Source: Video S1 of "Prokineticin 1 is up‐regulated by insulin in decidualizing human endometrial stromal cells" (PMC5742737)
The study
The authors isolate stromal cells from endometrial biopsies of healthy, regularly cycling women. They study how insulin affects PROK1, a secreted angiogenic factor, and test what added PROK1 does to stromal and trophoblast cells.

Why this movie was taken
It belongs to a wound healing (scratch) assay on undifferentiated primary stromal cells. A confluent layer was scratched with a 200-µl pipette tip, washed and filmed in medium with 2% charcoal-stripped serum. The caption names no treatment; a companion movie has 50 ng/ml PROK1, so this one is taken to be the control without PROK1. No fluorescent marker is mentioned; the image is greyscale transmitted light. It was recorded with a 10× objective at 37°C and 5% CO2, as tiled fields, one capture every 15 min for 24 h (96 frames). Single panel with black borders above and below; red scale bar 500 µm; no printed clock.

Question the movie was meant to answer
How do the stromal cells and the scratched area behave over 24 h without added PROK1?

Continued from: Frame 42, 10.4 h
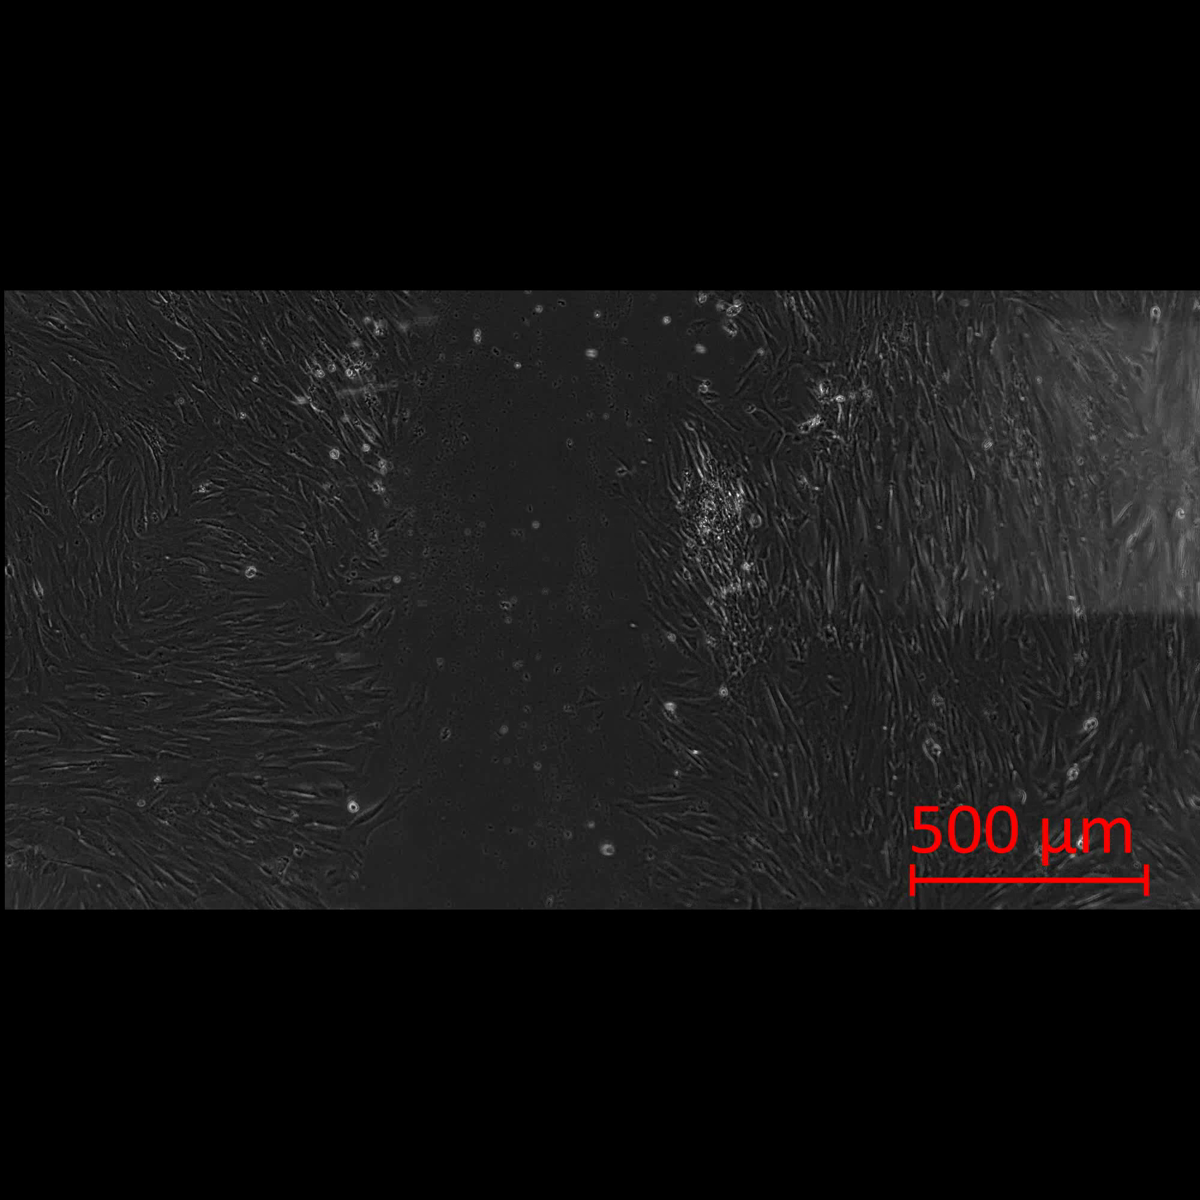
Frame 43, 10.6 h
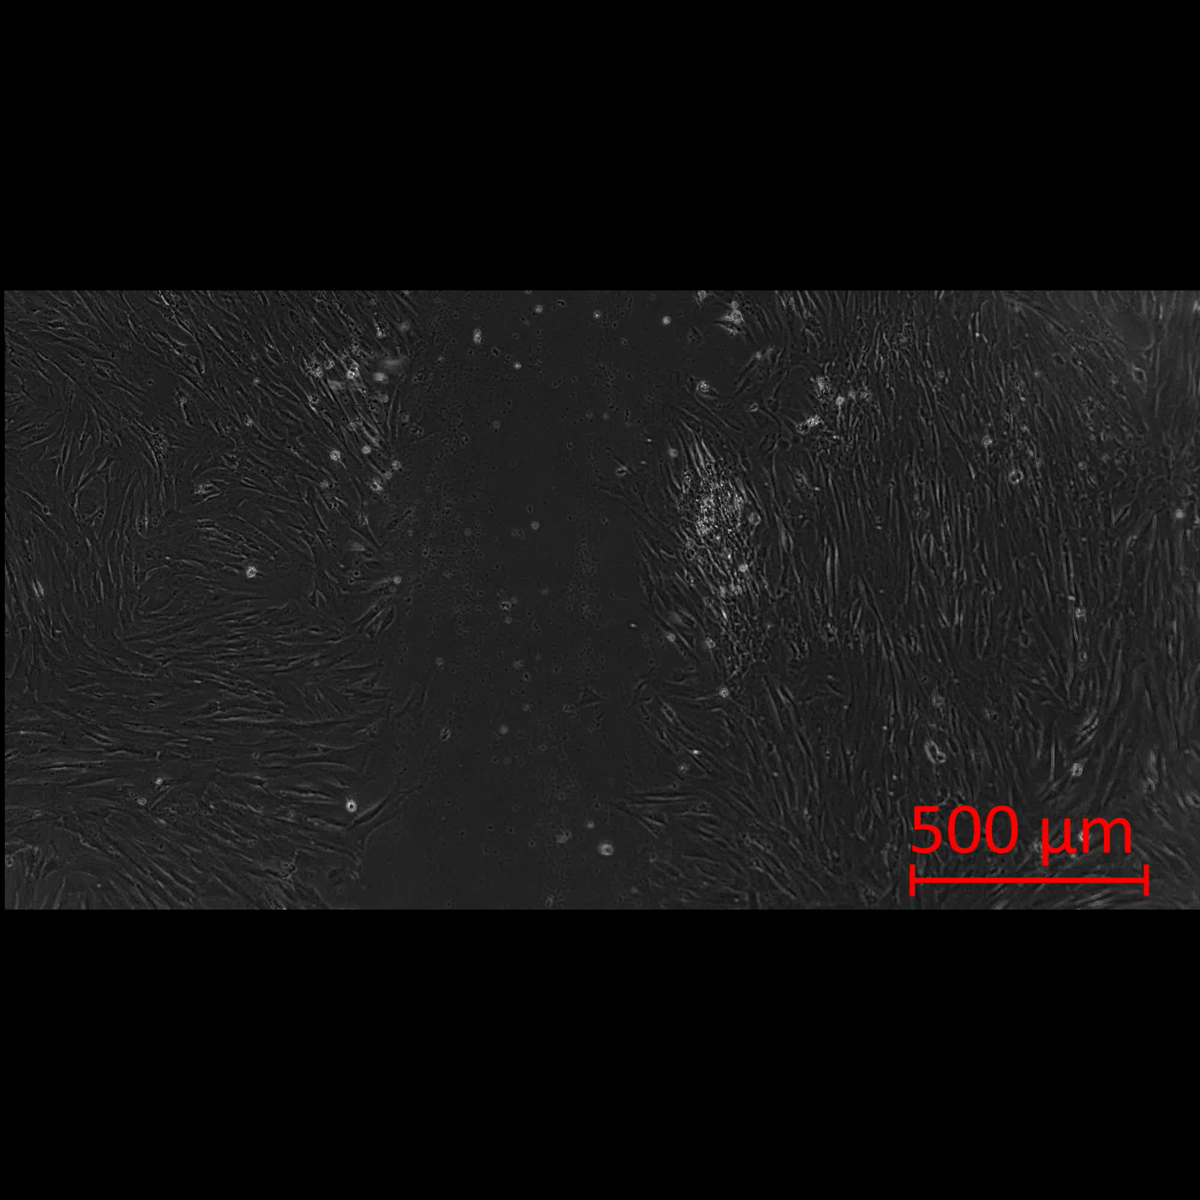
The stromal cells keep crawling too slowly for 15 minutes to move either margin measurably, and the central gap stays open. At the flap, the fan of parallel spindles holds its position and direction, as expected if its cells are anchored by focal adhesions and advance over hours. The granular head is still thick, but a bright band across its lower end has broken into separate rounded bodies, probably loosely held cells or debris shifting as the cells beneath loosen. In the notch, slender cells change outline slightly without a clear gain in ground.

Deep behind the flap, the aligned cells keep their arrangement once the uneven illumination clears. The fast change there is division: the two-lobed cell seen at 10.4 h becomes two slender, parallel outlines in the same place, as daughters re-adhering would. Nearer the wound another two-lobed body persists, and a sharply outlined, faintly two-lobed cell newly appears among the aligned spindles. It is probably also in mitosis, though its rounding was hidden by the bright tile.

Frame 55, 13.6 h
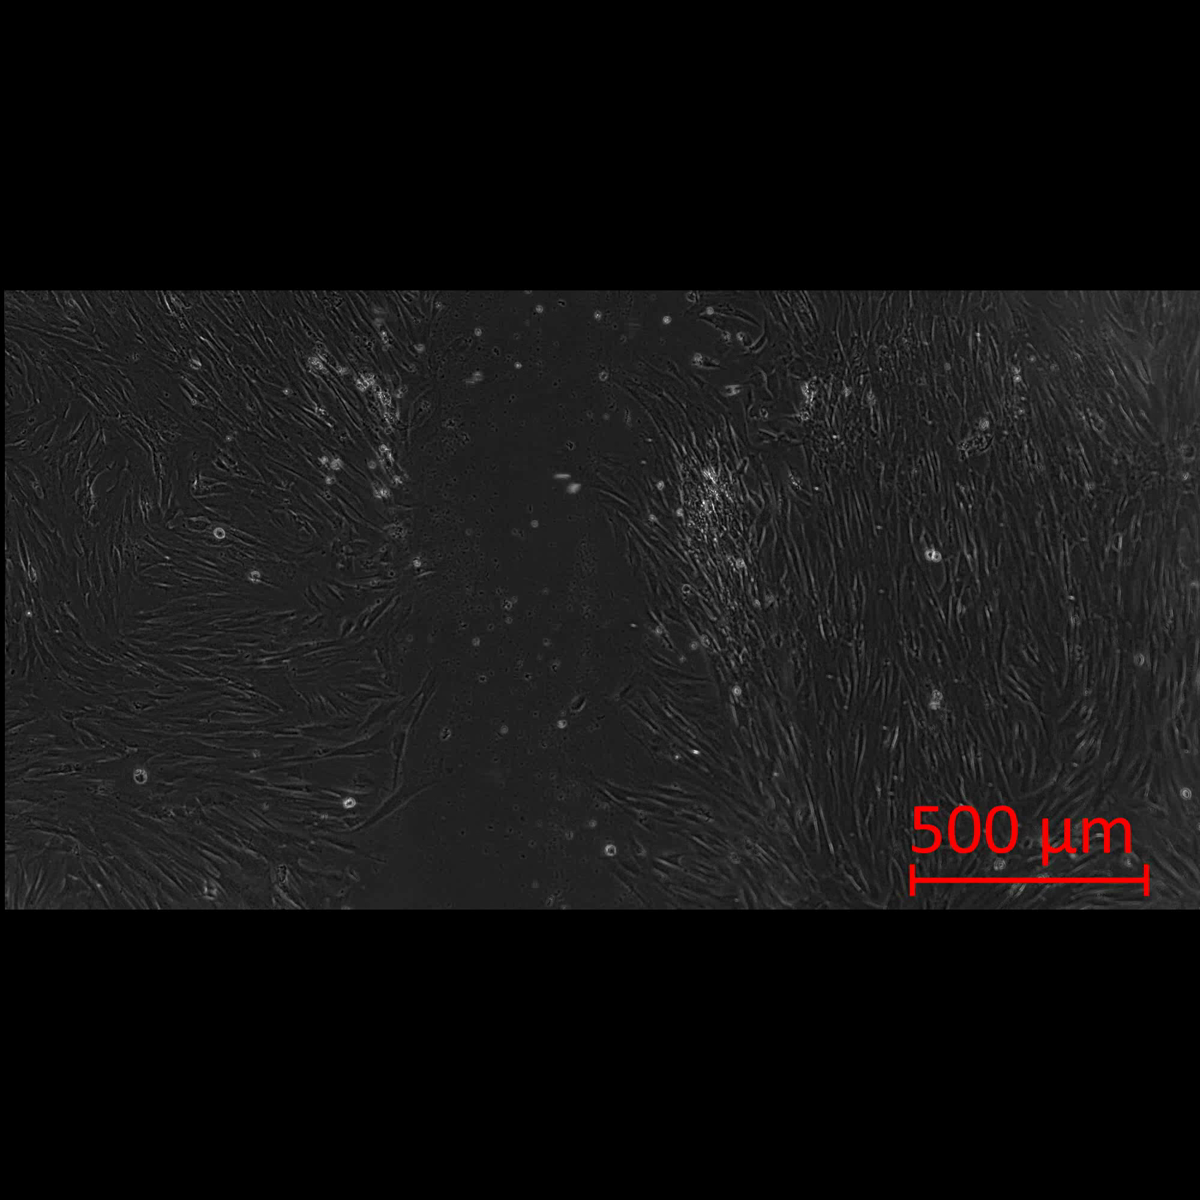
The stromal cells are now carrying both margins into the wound, still as aligned individuals. From the flap, the parallel spindles extend roughly 50–100 µm farther, gradually, with separate slender tips leading; the granular head loosens into strands in line with them. Sustained polarised crawling explains this better than passive slumping, and alignment with neighbours probably keeps the stream coherent. Opposite, the lower edge gains perhaps 50 µm, but several long cells there lie along the margin rather than pointing across it. They may be turning as they explore, which would slow direct closure. A cell-free gap of roughly 400 µm remains between leading tips.

Cells behind both edges keep dividing. The cell that appeared behind the flap at 10.6 h shows two joined lobes at 10.9 h before it is lost among its neighbours, so it probably split. Close by, a spindle swells from 11.1 h, becomes two stacked lobes at 11.6 h and gives slender outlines by 12.4 h. Another rounds at 12.9 h, is two-lobed at 13.1 h and flattens within 15 minutes; one in the opposite sheet does the same at 13.4 h. A bright pair behind the flap at 13.6 h comes from a single cell that had rounded at 13.4 h. Daughters reappearing in place argue against drift for these.

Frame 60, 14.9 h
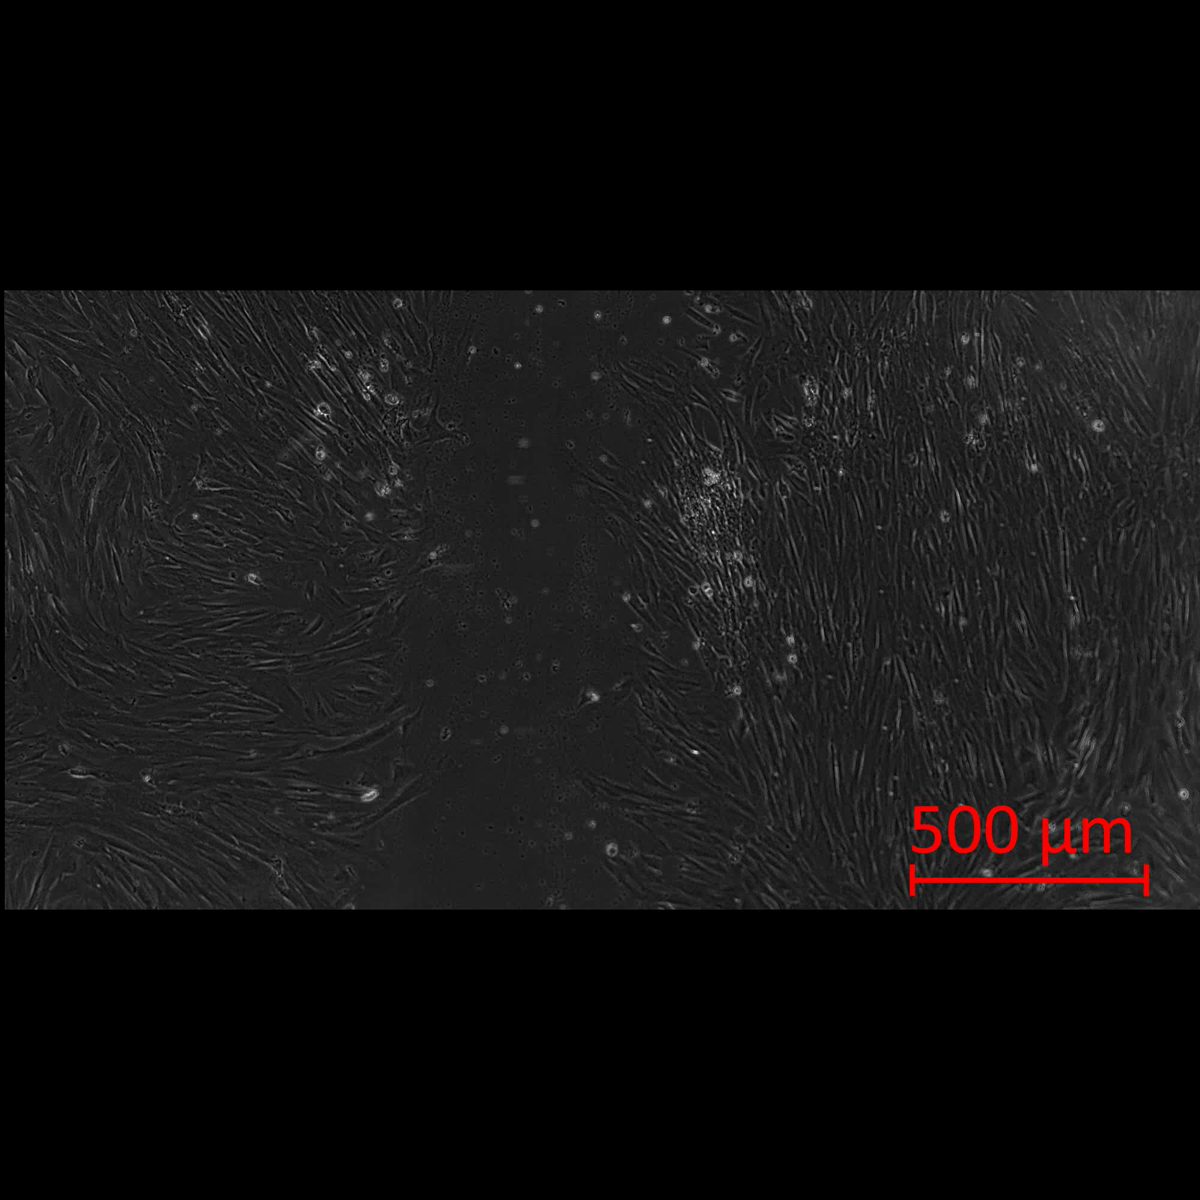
The stromal cells keep dividing while they migrate. The bright doublet behind the flap flattens where it lies into slender, low outlines by 13.9–14.1 h, as daughters respreading after cytokinesis would. Below the flap, a rounded cell seen at 13.9 h becomes two-lobed by 14.4 h and dims by 14.7 h. In the opposite sheet, a cell round since 13.4 h pairs at 13.9 h and flattens by 14.1 h, and another rounds at 14.1 h, pairs at 14.7 h and is no longer bright by 14.9 h. That order, in place and within about an hour, fits mitotic rounding, splitting and re-adhesion. Low serum evidently need not stop division. Not every round body follows it: another pair behind the flap shifts and disappears, as loose cells would.

Crawling continues: the fan's leading tips gain perhaps 30–50 µm. Opposite, a long cell lying along the margin is replaced after 14.4 h by obliquely oriented cells, suggesting turning or retraction, with little net gain there. The gap remains open, roughly 300 µm wide between leading tips.

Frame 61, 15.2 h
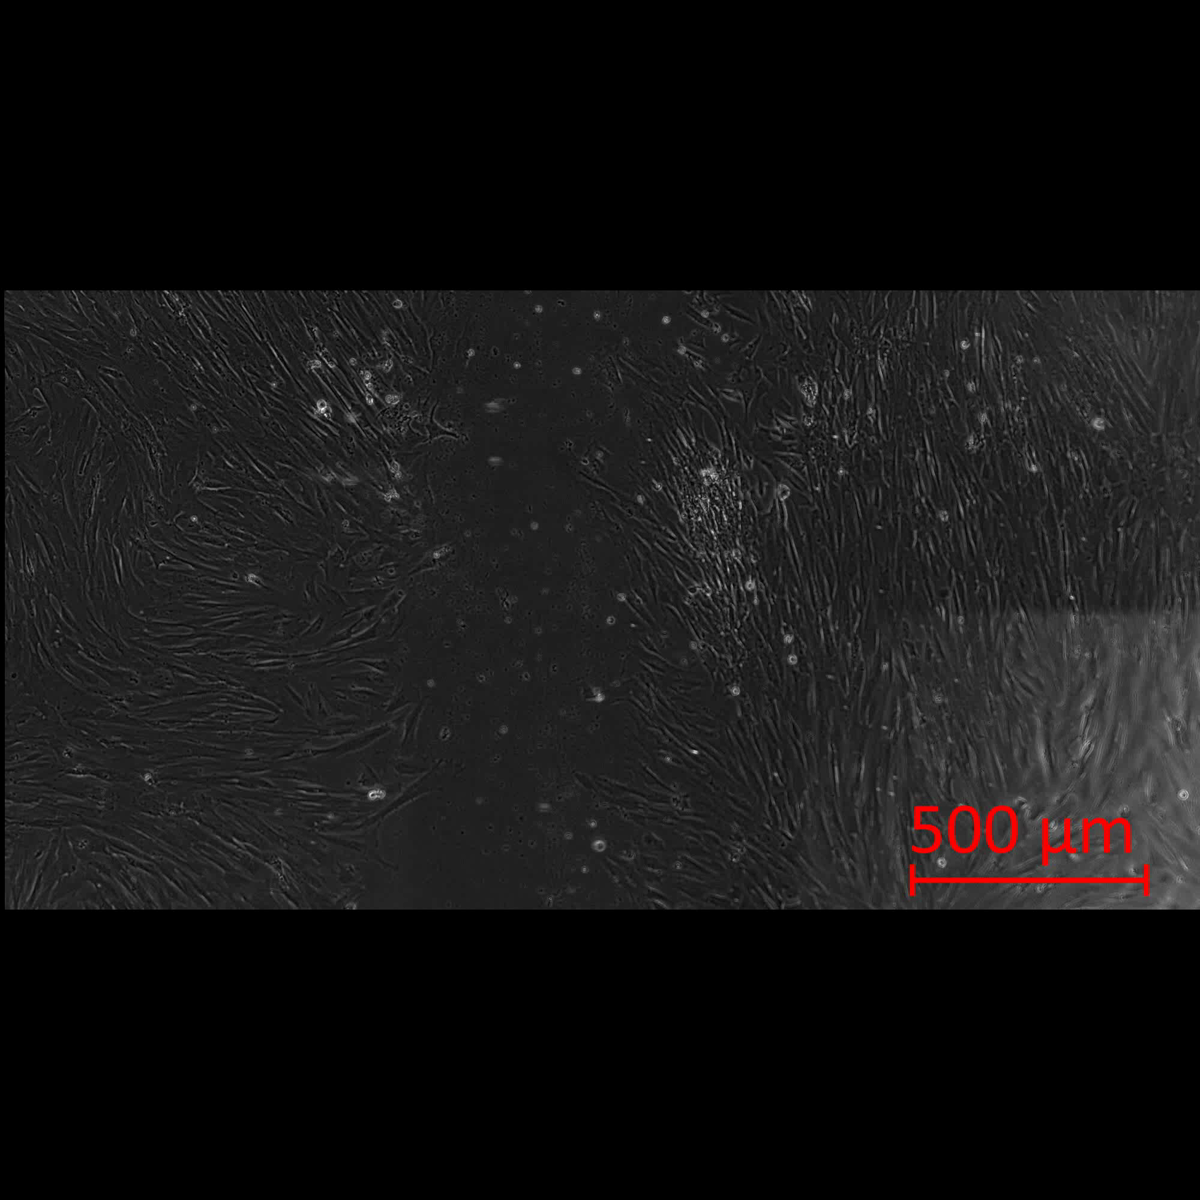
The stromal cells keep the same slow, individual advance, with neither margin clearly moving in these 15 minutes; the more informative changes are in cell shape. Within the lower flap, a cell that had been round since about 14.1 h and was two-lobed at 14.9 h is replaced at the same place by lower, curved outlines. That is the expected end of a division, with daughters re-adhering after cytokinesis. Beside the flap head, a conspicuous round cell now sits where only slender outlines lay before, still joined to a thin process. It is probably rounding for mitosis as it releases most of its focal adhesions; splitting would confirm it.

Near the lower opposite margin, a bright two-lobed body is the same bright rounded cell that has stayed there since the early hours. A mitotic cell would not remain round that long, so its present outline is more likely a change of shape, or overlap with another cell, than cleavage.

Behind the flap, cells keep their alignment beneath the uneven illumination, so the sheet did not reorganise there. Loose bodies near the opposite upper margin shift or disappear, consistent with drift.

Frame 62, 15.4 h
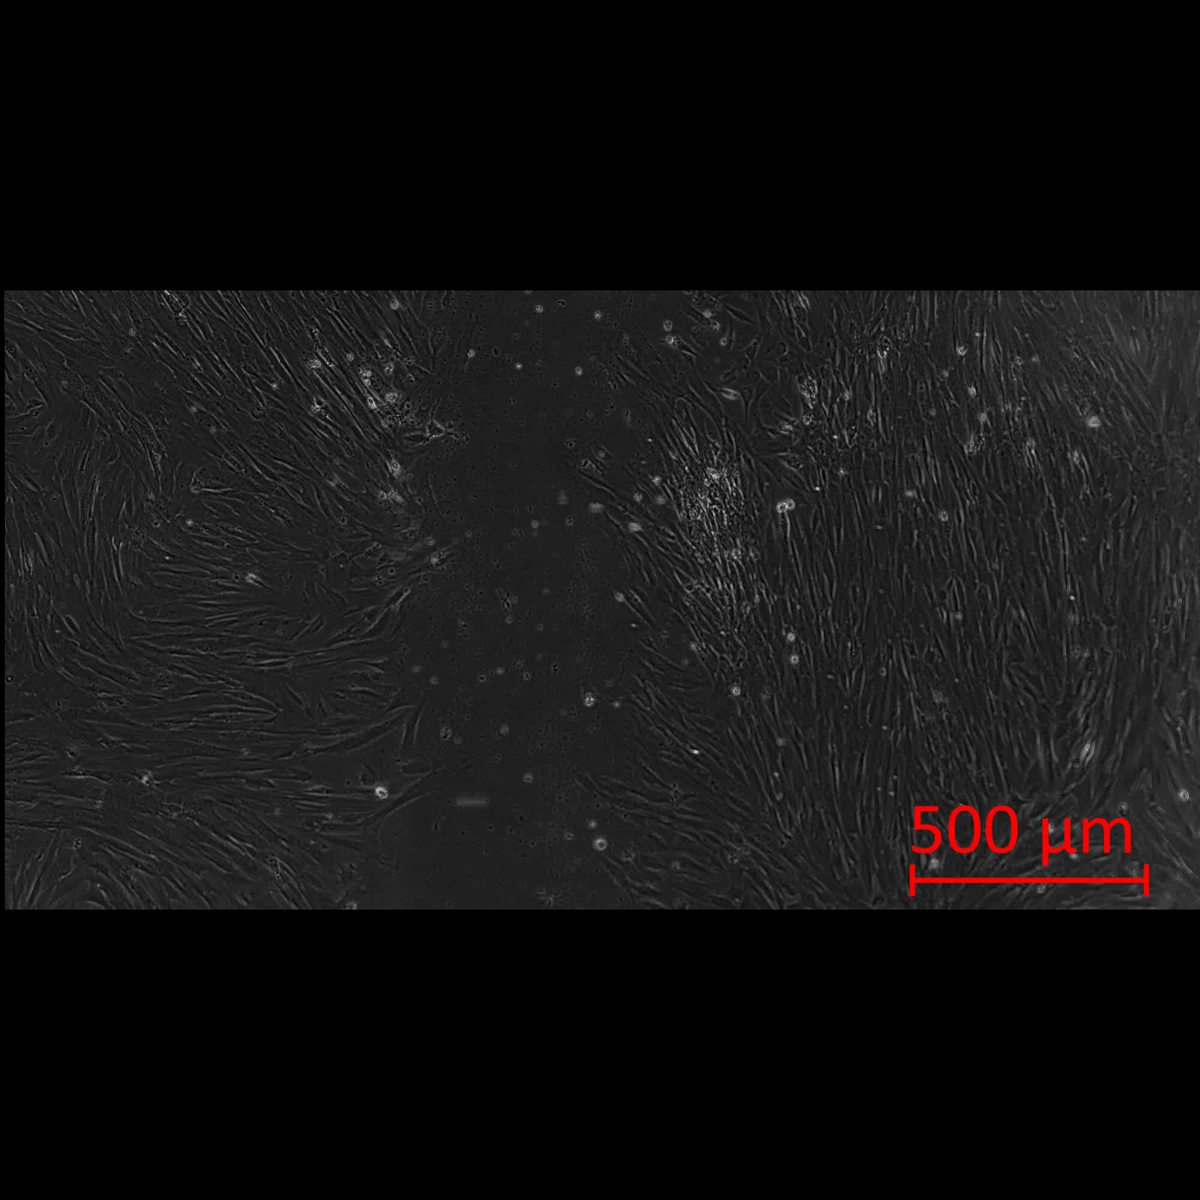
A stromal cell beside the flap head is dividing. The round cell that appeared there at 15.2 h is now a tight pair of smaller, equally bright lobes, as expected when an actomyosin ring cleaves a rounded cell in two. The pair sits roughly 30 µm from the earlier position but remains joined to the same thin process below, perhaps a retraction fibre that tethers it or a neighbouring spindle. Two loose cells meeting is much less likely; lobes that flatten in place would settle it.

Near the lower opposite margin, the long-lived bright cell returns to one compact body. Cleavage would not reverse, so its brief two-lobed outline was a change of shape or overlap. A streaked body in the gap moved during capture, so it is loose.

Both margins hold their positions, and the deep sheet keeps its swirl now that the illumination patch has gone. Division can therefore change a cell within 15 minutes, while crawling needs hours to show.

